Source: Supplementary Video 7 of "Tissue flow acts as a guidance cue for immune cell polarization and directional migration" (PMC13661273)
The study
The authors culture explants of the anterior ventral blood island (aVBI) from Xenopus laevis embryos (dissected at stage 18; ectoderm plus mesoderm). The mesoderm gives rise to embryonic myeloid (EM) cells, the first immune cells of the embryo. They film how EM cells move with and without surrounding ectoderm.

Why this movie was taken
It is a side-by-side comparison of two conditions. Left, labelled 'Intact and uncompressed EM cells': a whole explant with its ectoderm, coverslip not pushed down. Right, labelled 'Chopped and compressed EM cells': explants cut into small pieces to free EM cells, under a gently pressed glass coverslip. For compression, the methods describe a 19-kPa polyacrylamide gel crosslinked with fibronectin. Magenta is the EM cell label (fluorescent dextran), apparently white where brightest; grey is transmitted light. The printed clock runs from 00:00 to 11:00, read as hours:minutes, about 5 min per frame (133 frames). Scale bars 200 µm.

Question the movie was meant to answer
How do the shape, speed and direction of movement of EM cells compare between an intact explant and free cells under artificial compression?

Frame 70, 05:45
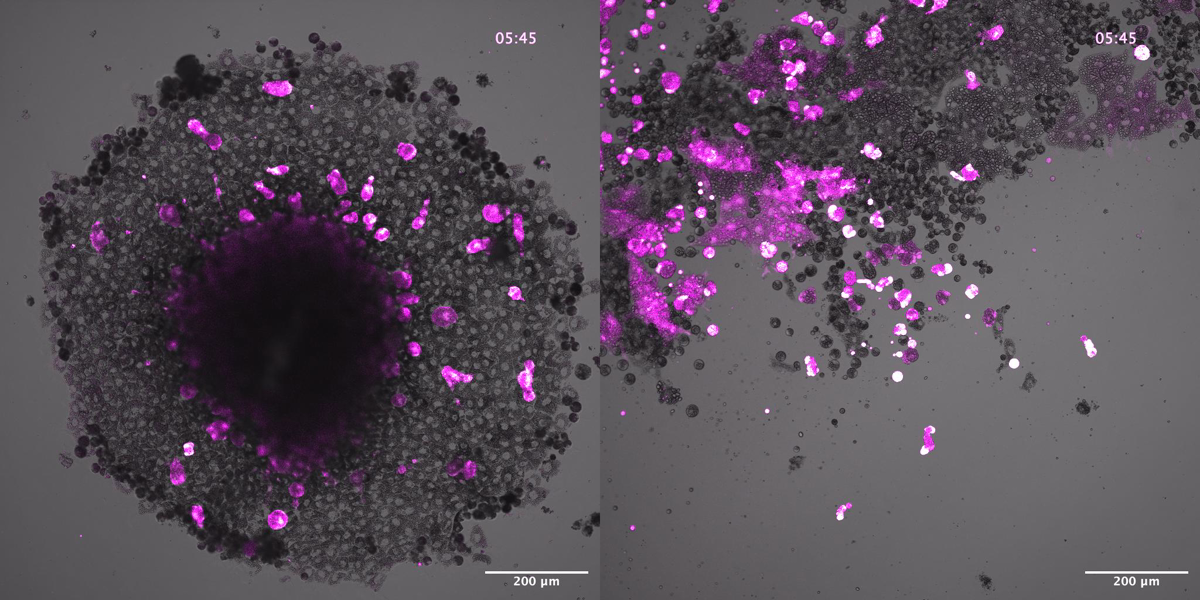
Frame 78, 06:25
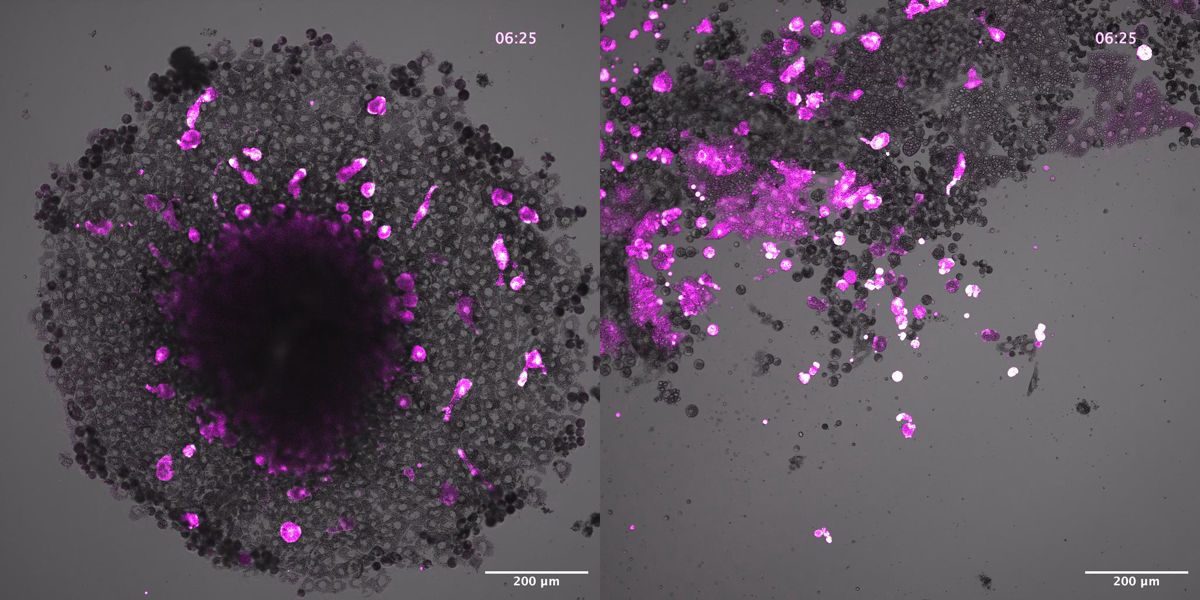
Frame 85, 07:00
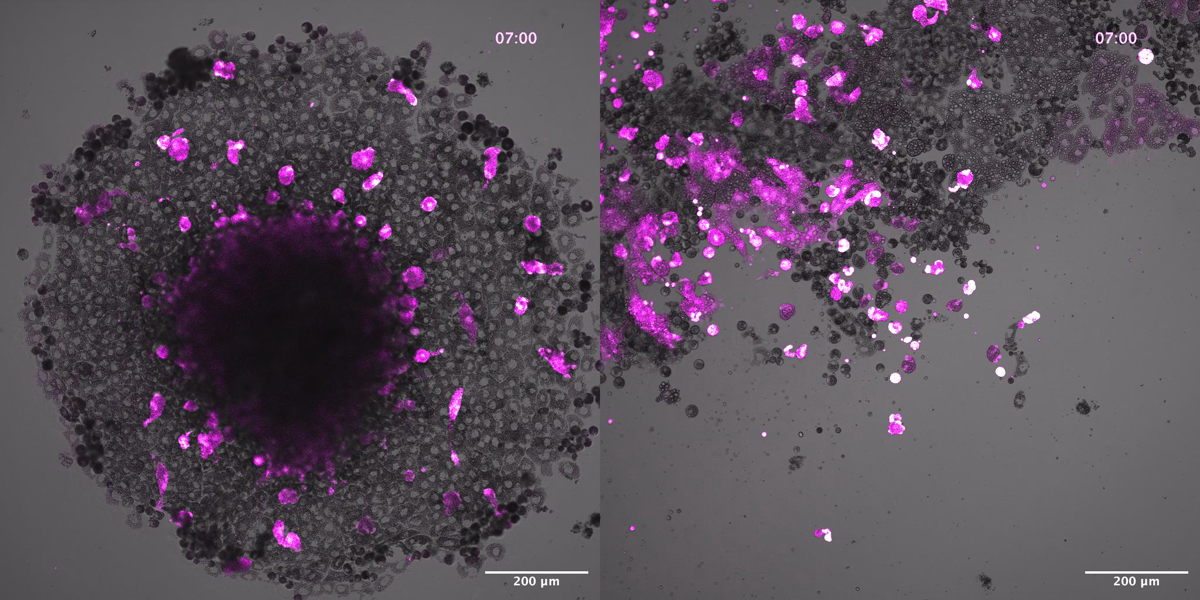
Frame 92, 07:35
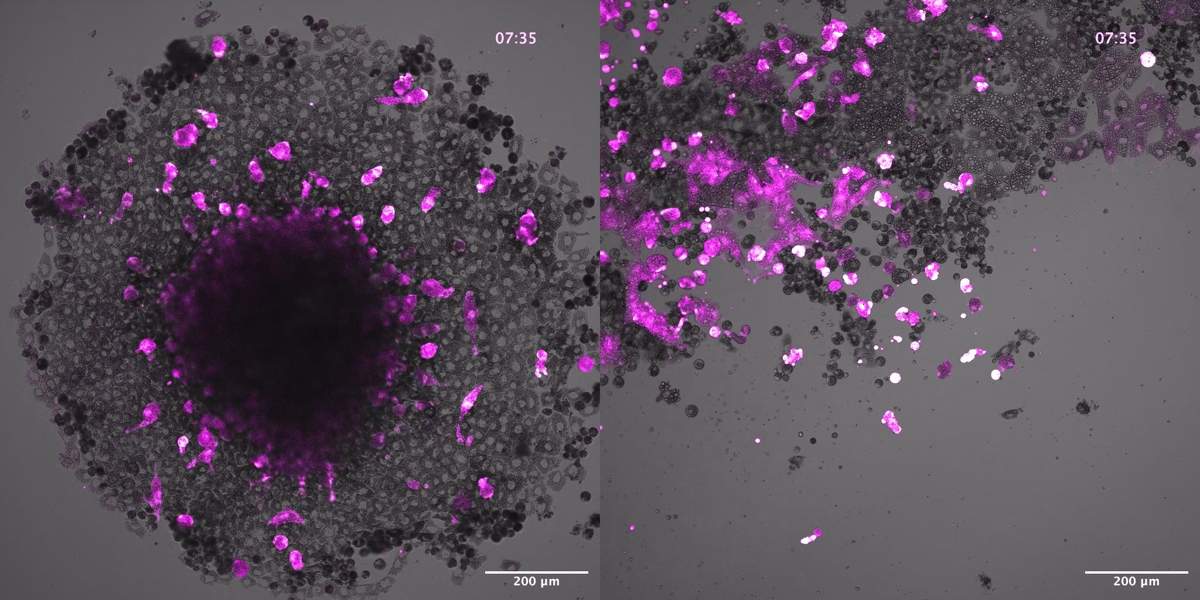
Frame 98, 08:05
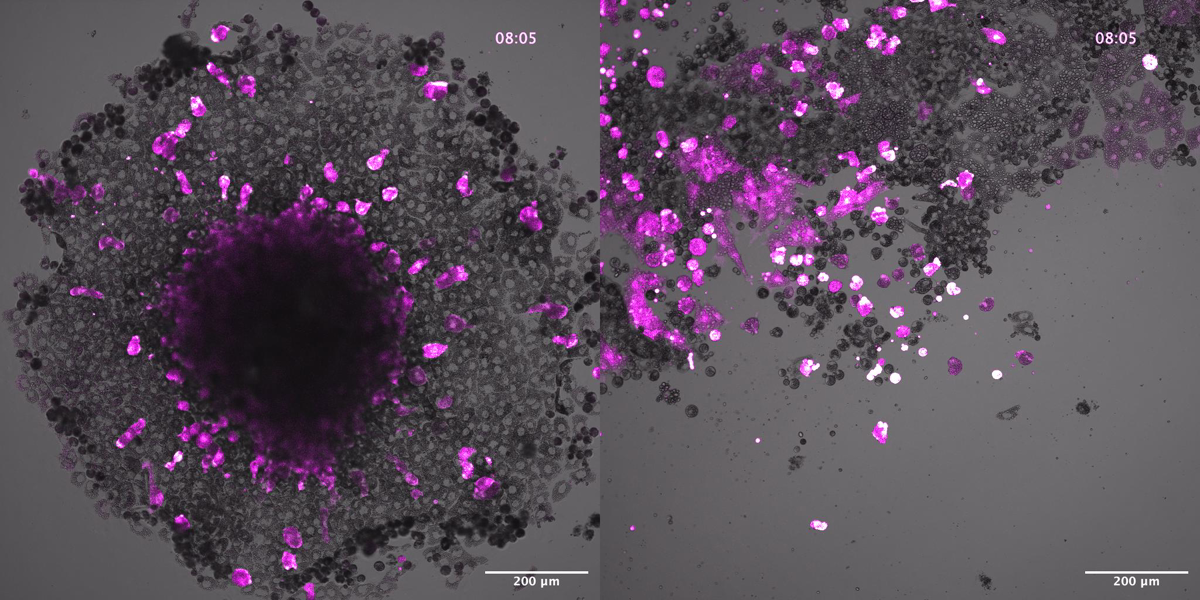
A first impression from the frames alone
Freed EM cells keep deforming for hours after sustained travel stops. Frames: until about 05:45 the best runners crossed hundreds of micrometres at roughly 9-20 µm/min. From about 06:25 most isolated cells stayed within tens of micrometres while still stretching, rounding and forming lobes, with only occasional short lurches and returns. Known: in confined zebrafish progenitors, fast movement depends on one stable bleb-like front. Inference: contractility outlasts the single dominant front or the traction, so polarity or coupling to the surfaces may fail before force generation. A selection effect is possible, because the fastest cells left the field early and the remaining ones may always have been poor movers. However, the original lone crawler appears to belong to both phases.

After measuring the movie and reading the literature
One stalled immune cell pivots about its rear
Two of three free frog embryo immune cells followed under glass stopped travelling about six hours in but kept changing shape for five more hours, one of them holding its round rear almost still for stretches while its front swept around it, whereas the third paused beside another cell and then crawled hundreds of micrometres again.

The reader proposed that freed, compressed myeloid cells stop travelling about six hours into the film yet keep changing shape. Of three cells I could follow through this time, two stop for good and one travels again. Cause is untested: myosin, adhesion and gap height were not imaged in these cells.

Cell A crosses the open gel at 11-12 um/min, stops at frames 75-76, and then moves 1-2 um/min to the end, with unchanged shape-change rate and area. Cell B stops at frames 73-75, but its shape change falls by about a third and it lurches occasionally. Both cells are seen in both phases, so selection alone cannot explain them. Stage, brightness and timing are steady.

Cell C stops at the same time on touching a dark adherent cell, then leaves and crawls about 465 um in 90 minutes. The chamber therefore still permits travel. The near-synchrony of A and B nevertheless keeps a regional change in the gap open, and cell area is a poor gauge of height.

Close up, A shows something specific. In two bouts one round pole stays within 1.4-3.4 um while the bright lobe swings through most directions; the same shapes pivoting about a still centroid would move that pole 7-9 um. This covers 6 of 13 overlapping windows after the stall and 0 of 7 before it. No speck is visible at the second holding place, though one lies near the first. I infer a held rear. In B the test fails in all 13 windows, although B looks similar by eye. During the stall A's centroid moves opposite to its bright lobe, as in extend-and-retract cycles. Multi-lobed shapes are common later. So loss of a single front is not the first event in A, and held-rear pivoting cannot account for the whole stall or for B.

Video 6 shows slowing too, gradual and confounded by departures; uncompressed cells there are slow throughout. Pinning could not be tested in it.

The paper's text reports pooled speeds and shape over time, with no stall described for compressed cells. Its figures could not be opened. Polarised confined cells that do not translocate on passivated surfaces are known (PMC4328143), as are neutrophils with working fronts and failed rear retraction. What remains is one cell with two bouts of pivoting: a small case of a known kind. Imaging rear adhesion and myosin every 10-30 s in stalled cells, with measured gap height, would decide it.

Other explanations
1. Chamber-wide or regional change (gap height, drying, medium ageing), about 0.3. For: near-synchronous stalls of A and B; stalled speeds (1-2 um/min) near the paper's uncompressed mean of 1.95. Against: C later travels about 465 um; areas of A and B constant to within about 7%; one round bright particle stays 80-91 px. Area is a weak gauge of height: the mask is bright-biased and does not separate compressed from uncompressed cells in Video 6. A local height change is not excluded.

2. Cell ageing, dextran or light damage, about 0.15. For: gradual slowing in Video 6, B's falling shape change. Against: abrupt stops, hours of deformation, C active.

3. Selection, about 0.05 as sole cause; A and B are followed through both phases. It does contribute to the population drop.

4. Trapping on debris, about 0.1 as sole cause. A dark speck lies within about 14 um of A's first holding place and near B's; none was detected at A's second. Specks are common.

5. Tracking or drift artefact: excluded for A and B by eye and by debris drift; confirmed for late C in my first tracking.

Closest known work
Nearest: PMC4328143 (opened, passages). Confined zebrafish stable-bleb cells move about 17 um/min, and on PEG-passivated surfaces polarised cells with fast retrograde flow do not translocate. Same: polarised activity without travel. Differs: set by the substrate, not arising in a cell that had been travelling; no pivoting about the rear in passages read.

PMC3808352 (opened): filamin-A-null neutrophils polarise and extend but fail to retract the uropod; genetic, chemotactic, cells elongate.

PMC9630475 (opened): infected neutrophils progressively develop a uropod detachment defect with normal polarisation; cells elongate.

PMC13694715 and PMC10431918 (openings only): GPR84 and CD31 in uropod detachment.

PMC13661273: source paper (opened).

Left as new: one unperturbed compressed cell that goes from travel to bouts of pivoting about a held pole.

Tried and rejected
Early P and Q tracks merged; not used individually. C after about frame 96 swapped identity; replaced by a check. Pinning in B: seen by eye, failed the test in a check, dropped. The pooled A comparison in a check (4.0 vs 18.7 um; but 17.4 vs 20.8 in frames 91-105) is replaced by the windowed test. Track-line growth in Video 6 (1786 to 487 new pixels per frame) is confounded. Single-cell segmentation in Video 6 failed. Whole-panel signal novelty showed no drop (right panel 0.057-0.083 throughout); it is dominated by crowded tissue, but it does not support a panel-wide stall. Projected area is a weak height gauge.

